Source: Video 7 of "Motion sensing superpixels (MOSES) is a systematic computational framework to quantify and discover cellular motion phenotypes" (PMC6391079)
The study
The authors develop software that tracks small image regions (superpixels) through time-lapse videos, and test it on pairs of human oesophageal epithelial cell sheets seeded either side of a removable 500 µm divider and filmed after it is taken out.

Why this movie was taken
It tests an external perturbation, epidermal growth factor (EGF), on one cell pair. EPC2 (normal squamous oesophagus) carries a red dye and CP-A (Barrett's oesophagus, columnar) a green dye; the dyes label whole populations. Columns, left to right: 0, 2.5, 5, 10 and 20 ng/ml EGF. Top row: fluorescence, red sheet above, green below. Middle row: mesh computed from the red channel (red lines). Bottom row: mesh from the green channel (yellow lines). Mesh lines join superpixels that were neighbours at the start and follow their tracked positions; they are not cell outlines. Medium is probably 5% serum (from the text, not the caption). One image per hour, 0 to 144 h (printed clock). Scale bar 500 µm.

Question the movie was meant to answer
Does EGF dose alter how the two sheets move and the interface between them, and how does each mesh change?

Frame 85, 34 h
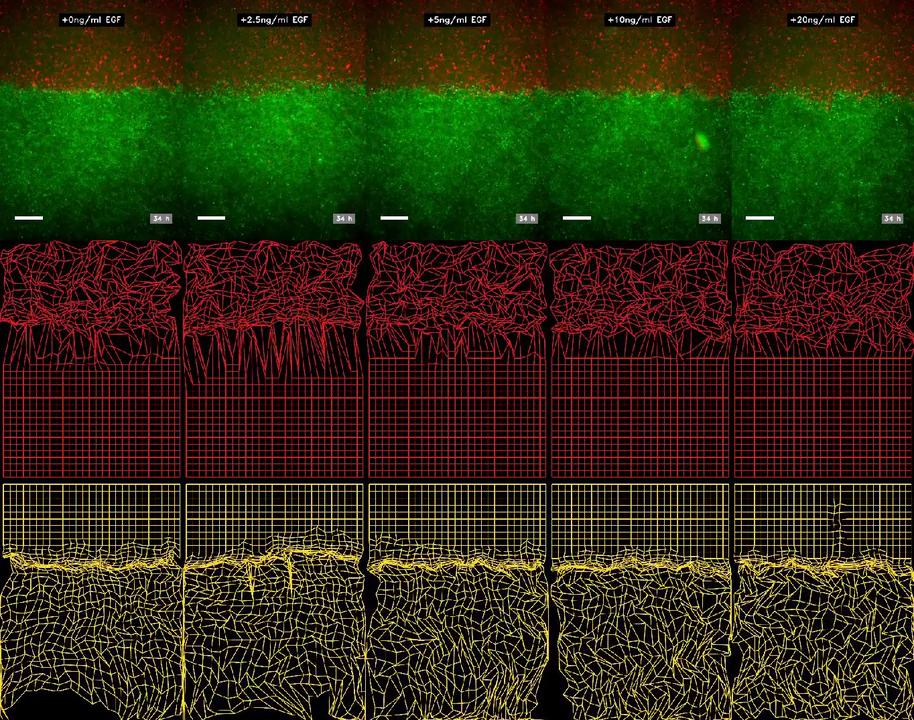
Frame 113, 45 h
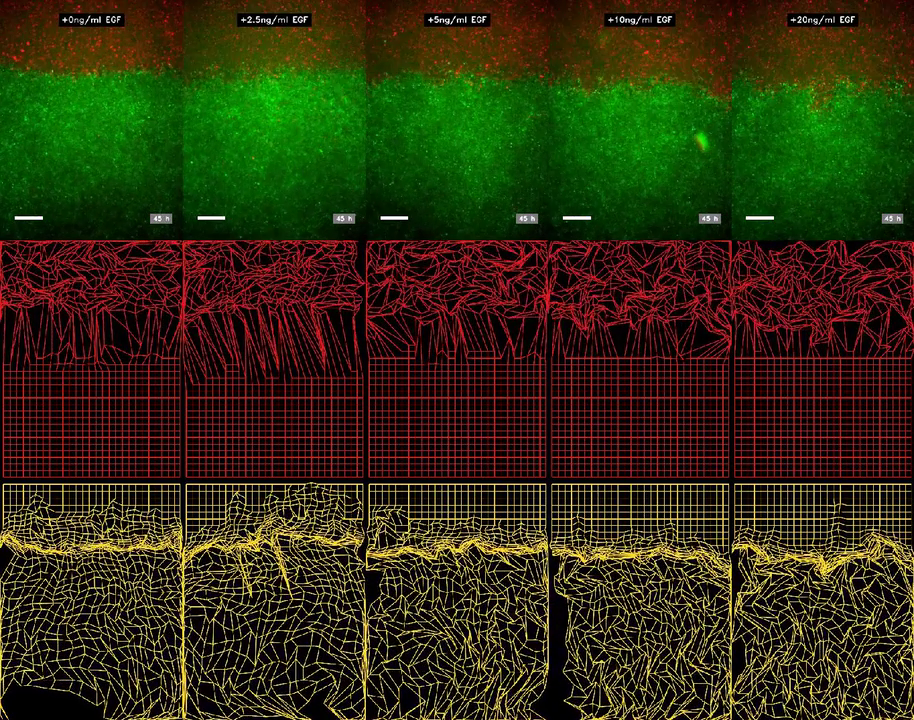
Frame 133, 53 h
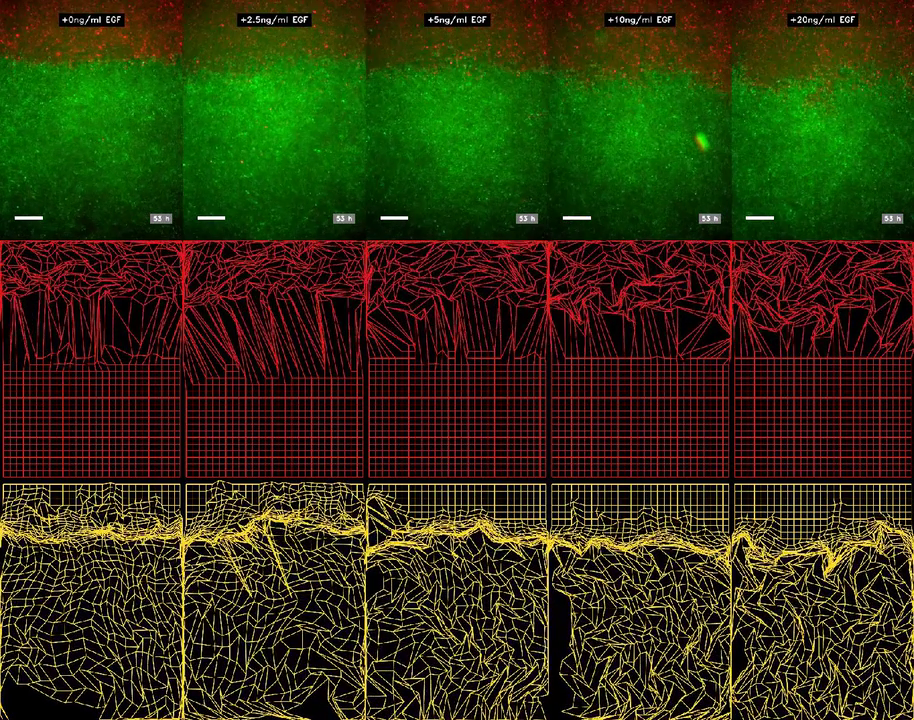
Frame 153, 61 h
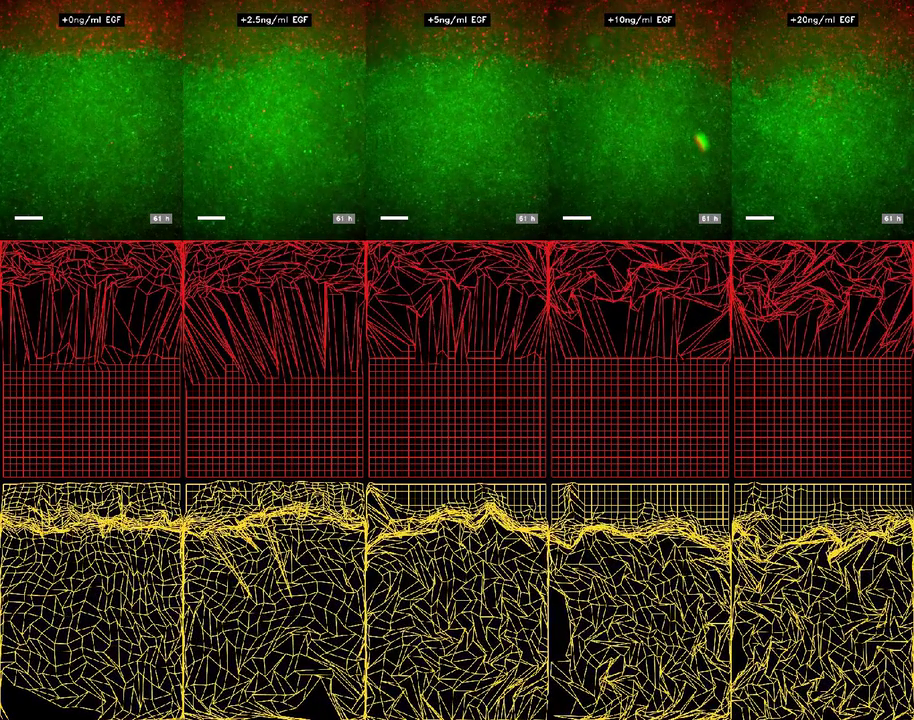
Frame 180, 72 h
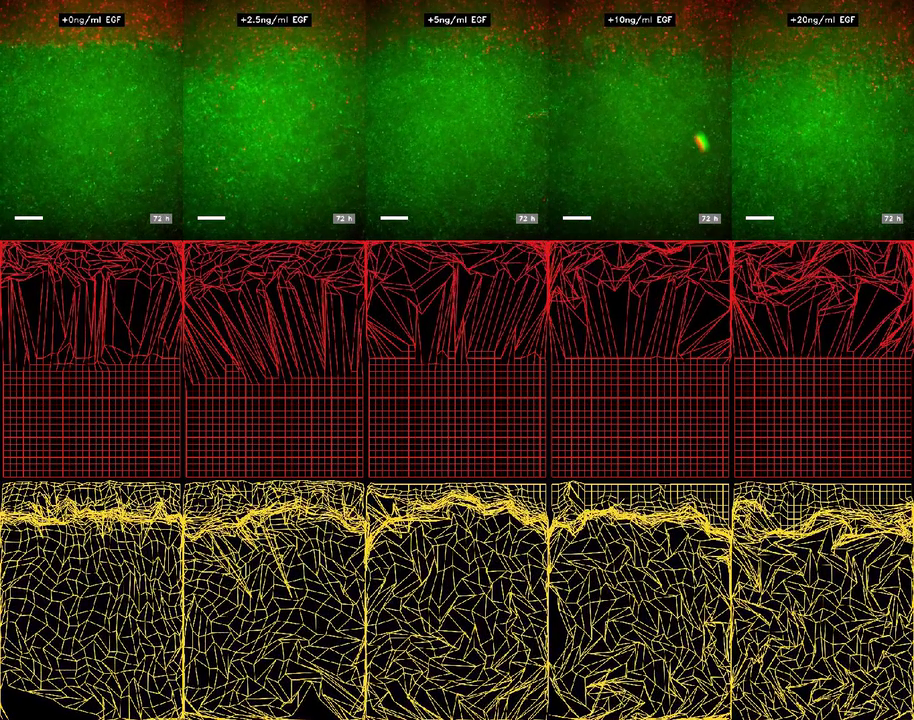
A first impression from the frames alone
The dose order of CP-A front speed flips between early and late phases. Seen: at 34-45 h the interface moves fastest at 0 and 2.5 ng/ml and slowest at 20. By 72-85 h the 0 and 2.5 fronts have stopped or recoiled while 5, 10 and 20 still advance. A single endpoint would say EGF increases CP-A invasion; an early one would say it restrains it. Inference: EGF may lower the coordinated push early by loosening coupling while prolonging motility later, or may first help EPC2 resist and later disadvantage it. The sign change suggests at least two processes with different time courses.

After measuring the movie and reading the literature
EGF makes the front slower but longer-moving
In one movie with one well per dose, the Barrett's cell front advances about half as fast at the two highest EGF doses up to about 57 h but keeps moving after the low-dose fronts have stopped; the late part is reported in the paper with replicates, while the early slowing could be ordinary variation between wells.

Two oesophageal sheets meet, and the Barrett's line, CP-A, pushes the squamous line, EPC2, back. In this movie the dose order of that push does reverse. From 25 to 57 h the front moves at 27.5, 24.8, 23.1, 14.7 and 13.8 µm/h from 0 to 20 ng/ml EGF; from 66 to 103 h at 1.8, -5.0, 10.0, 15.7 and 15.5. Texture flow behind the front agrees, and timing and scale are sound. There is one well per dose. Two details change: 10 ng/ml is slowest at 34-45 h, and only the 2.5 ng/ml front clearly recoils.

The late half is strong. Both low-dose wells have stopped or recoiled by 72-85 h while all three wells at 5-20 advance. Two of two no-EGF wells in other movies also stop or nearly stop. Behind the front, the low-dose CP-A sheet flows back, as do three of three no-EGF CP-A sheets in Video 6, while backflow is weak at 5-20. The paper reports farther displacement and loss of the plateau with 40 videos.

The early half is weak. No-EGF fronts in Videos 6 and 2 run at 17.0 and 16.4 µm/h over 25-57 h. They exceed the two high-dose wells by only 2-3 µm/h and are slower than the 5 ng/ml well. Replicate-mean normalised strain at 20 ng/ml lags to about 40 h, but normalisation hides absolute speed. Ordinary variation therefore remains a serious rival.

The reader's cause, looser coupling, was tested as far as possible and did not hold up well. In these wells CP-A motion before contact reaches less deep at 5-20. But without EGF, Video 6 is equally shallow. When the front lag is largest, the high-dose interior moves forward as fast or faster, and in a more ordered way, than the low-dose interior. Shorter correlation lengths at high dose still favour it. Early EPC2 resistance is also untested, since both lines receive EGF. A mere delay is unlikely, because at the same front position the high-dose fronts are slower, and they later travel farther.

The paper already plots the pattern: Fig 4B shows position and velocity over time for, apparently, these wells, and Fig 5E maps the dose shift of strain curves. I found no statement of early slowing or of reversal in the passages read; the text says speed is slightly enhanced. 

Verdict: a real pattern in one movie, mostly in the paper's figure; its late half replicated by the authors, its early half and all mechanisms untested. Un-normalised front curves from the 40 videos would settle it.

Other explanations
1. Well or experiment variation explains the early lag: about 0.4. For: one well per dose; no-EGF fronts range 16-27 µm/h; no gap at 2.5; cell density varies between videos. Against: monotonic order in five side-by-side wells at 25-57 h; the lagging normalised strain mean.

2. Looser coupling in CP-A weakens the early push: about 0.2. For and against as above.

3. EGF helps EPC2 resist early and disadvantages it late: about 0.15. For: EPC2 moves faster in EGF in 0% serum (Fig 4 supplement 2C), and my evidence against it has weakened. Against: before contact EPC2 near its edge moves only about 0 to -4 µm/h at 0, 5, 10 and 20; 2.5 cannot be used because it has no gap. Not excluded.

4. Delay only: about 0.1. For: contact 2-4 h later at 10-20. Against: at matched front rows 95-80 the speeds are 30.9 / 27.8 / 23.1 / 14.6 / 12.1, and the high-dose fronts pass the low-dose stopping place.

These four concern the early lag; the rest, about 0.15, is mixed or unknown causes.

5. Artefact (dye, threshold, timing): under 0.05, as texture flow agrees.

6. Field edge sets the final stops at 5-20 (about 500-620 µm from the top): cannot be excluded. Unlikely for 0 and 2.5, which stop at about 800 and 1,060-1,130 µm.

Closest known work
PMC6391079 (source, opened): nearest. Same wells in Fig 4B; late half stated with replicates; what is left is only the unstated early slowing and the reversal read from that plot.
PMC3435317 (opened, passages): HGF/SF changes front and rear motion by wound-healing phase; different factor and cells, and distant cells accelerate.
PMC6131553 (opened, passages): EGFR signalling is needed for serum-triggered keratinocyte sheet motion; no dose reversal in the passages read.
Not opened, search extract only: PMC4735862 (HaCaT closure with EGF dose and stiffness), PMC13290391 (HB-EGF raises speed and coordination), PMC12866692 (EGF-dependent flocking); the last two are opposite in sign to an early slowing.
Seven searches returned no title or opening describing an EGF dose reversal at a tissue interface; this is a limited search.

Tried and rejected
Pre-contact reach of CP-A motion as an EGF effect: fitted these five wells but 1 of 1 no-EGF EPC2:CP-A sheet and 1 of 2 CP-A:CP-A sheets of Video 6 are also shallow; Video 2 is too narrow to test. Steepest-gradient front: unstable. Contiguous-edge front: noisy at 10 ng/ml after 57 h. Vertical correlation length: dominated by the velocity gradient, not used. Video 6 EPC2:OE33 as a model of high EGF: tracking fails after about 60 h as dye is lost. Automatic Video 2 scale in a check was wrong; corrected in a check. Optical flow of the main movie ends at 117 h. Starting green brightness is similar in all wells (92-101), but this does not measure cell density.

